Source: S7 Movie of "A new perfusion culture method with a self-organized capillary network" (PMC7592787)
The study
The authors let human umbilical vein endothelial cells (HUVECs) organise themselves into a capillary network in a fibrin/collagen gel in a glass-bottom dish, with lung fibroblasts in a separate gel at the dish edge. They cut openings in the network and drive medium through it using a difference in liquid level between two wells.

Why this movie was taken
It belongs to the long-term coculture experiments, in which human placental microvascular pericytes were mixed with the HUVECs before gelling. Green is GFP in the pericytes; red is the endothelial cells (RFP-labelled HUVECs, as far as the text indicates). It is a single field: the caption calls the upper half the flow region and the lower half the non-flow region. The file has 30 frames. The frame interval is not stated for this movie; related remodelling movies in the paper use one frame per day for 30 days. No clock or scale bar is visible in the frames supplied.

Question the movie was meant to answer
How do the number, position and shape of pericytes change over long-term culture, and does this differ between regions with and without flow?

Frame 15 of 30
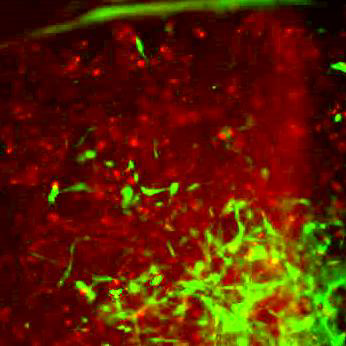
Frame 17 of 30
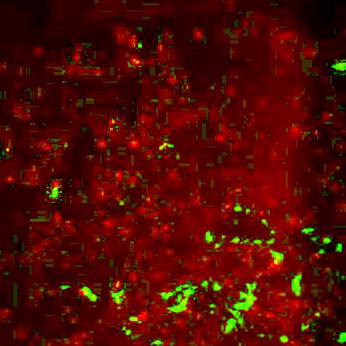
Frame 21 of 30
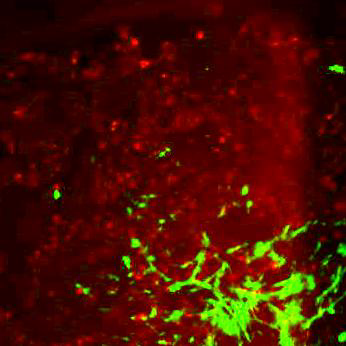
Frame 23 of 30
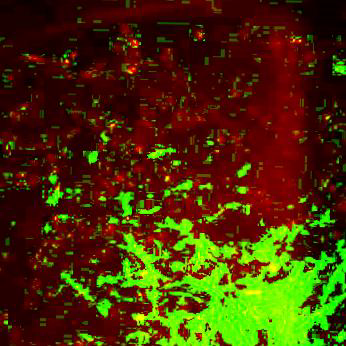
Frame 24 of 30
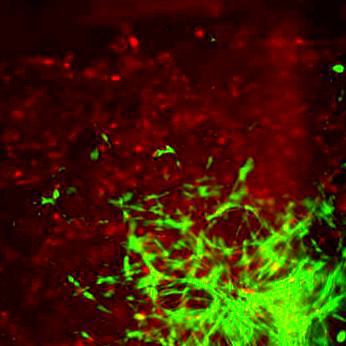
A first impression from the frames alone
A faint RFP-rich beaded line may mark an endothelial edge just before pericyte signal returns along it. Seen: while the pericyte mesh is nearly undetected in frame 19, reddish-orange grains run along part of the patch edge. In frame 20, beaded GFP strands appear close to that line. The patch itself is clearly darker than its surroundings. Inference: this may be the first hint of the endothelial wall the notes could not resolve, with pericytes on its outer face. The orange tint could instead be weak GFP mixed with background RFP.

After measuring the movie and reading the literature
No red line detected ahead of pericytes
At the edge of one dark patch, a faint orange line thought to show vessel cells just before support cells returned was not detectable in the red channel, and green support-cell signal was already on that edge two frames earlier; a very faint red edge cannot be excluded.

What cannot be tested comes first: there is one patch in one field, neither other movie opened shows GFP pericytes, and no endothelial or collagen stain accompanies this movie. Whether an endothelial wall or sleeve guides pericytes is therefore untested.

In this culture endothelial cells (red) surround islands of gel and pericytes (green) build up without flow. The first reader saw orange grains on a dark patch's edge in frame 19 and beaded pericyte strands there in frame 20, and suggested an endothelial edge appears just before pericytes return.

The patch is real: darker than its ring in 30 of 30 frames. Orange beads on its edge are visible. A red line is not detected on the core-facing side. Red rises there as a step without a peak. On the path of the frame-20 strand, frame-19 red is unremarkable in 3 of 3 arms, while green is modestly raised in 2 of 3. Contours drawn without reference to frame 20 give no core-side red ridge in 10 of 10. The limit is about 10-15 counts.

The order also fails. Green is already on the edge in frames 17 and 18, red is not detectably so, and frame-19 green tracks frame-20 pericyte signal better than red does (0.52 v 0.14). I think the beads are weak pericyte signal over red background (about 65%).

Several results pull the other way. Red is raised on the path in frames 15 and 20, and frame-18 green does not predict frame-20 strands. The flow-facing side has a weak red ridge in 2 of 10 contours. In red-only movie S5 the same test finds 14 of 20 island rims in frame 1 but 2 of 11 in frame 24, so a missing ridge is weak evidence. P values are uncorrected.

The cause of the green trough is unresolved. Green is clipped from frame 14, but three bright reference cells hardly change across frames 18-20 and red sharpness is flat. I withdraw a uniform exposure or focus dip as shown.

A faint rim would be ordinary. The paper's Fig 5f and S3d show red-bordered gel islands with pericytes beside or inside them, and Fig 5d, by eye frame 20, contains these strands. Pericytes moving along endothelial tubes in fibrin are filmed in PMC3877341. Only the red-before-green order would be new, and it is not supported here.

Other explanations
(1) A real thin endothelial rim, too faint to resolve, round a gel island (about 25%). For: red steps down at the patch; weak flow-side ridge (2 of 10 contours); S5 islands have rims but 10 of 11 down to few are detected by the same test late (2 of 11 detected in frame 24), so non-detection is weak evidence; S3d and Fig 5f show exactly such red-bordered islands with pericytes beside or inside them. Against: no core-side ridge (0 of 10 contours) and green present earlier. This rival would not rescue the claim that red comes first, and is ordinary. (2) Chance alignment of scattered red grains and compression blocks (about 10%). For: red along the path is within the null. Against: green is modestly above it. (3) Empty collagen IV sleeve guiding pericytes: sheaths are in Fig 3i and S3k, but there is no collagen channel here; not testable.

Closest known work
Nearest: PMC7592787 (source, opened): same coculture, red-bordered islands with pericytes beside them; differs in giving no red-before-green order. PMC3877341 (opened, passages): human pericytes in fibrin recruited to endothelial tubes and moving along their outer surface in 5-day movies; same general relation, no flow. PMC11219904 (opened, passages): pericyte recruitment and basement membrane on endothelial tubes in collagen, movies to 72 h. PMC10745711 (opened, passages): HUVEC, placental fibroblasts and pericytes under flow; pericytes associate with vessels; no edge timing. PMC6863948 (search result only): abandoned vessels in mouse cornea. What is left as new: only the red-before-green order, which these data do not support.

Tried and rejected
First patch mask (threshold 80) failed; discarded, redone at 96. Two reference-cell windows in a check missed their cells; redone in a check. My first reading, that frame 19 is a uniform display or focus dip, is withdrawn: reference cells and red sharpness do not show it, though saturated cells are insensitive to scaling. Frame-20 green on a frame-20 template is circular, used only as a positive control. Simple linear red-green leakage not shown (slope 0.02).

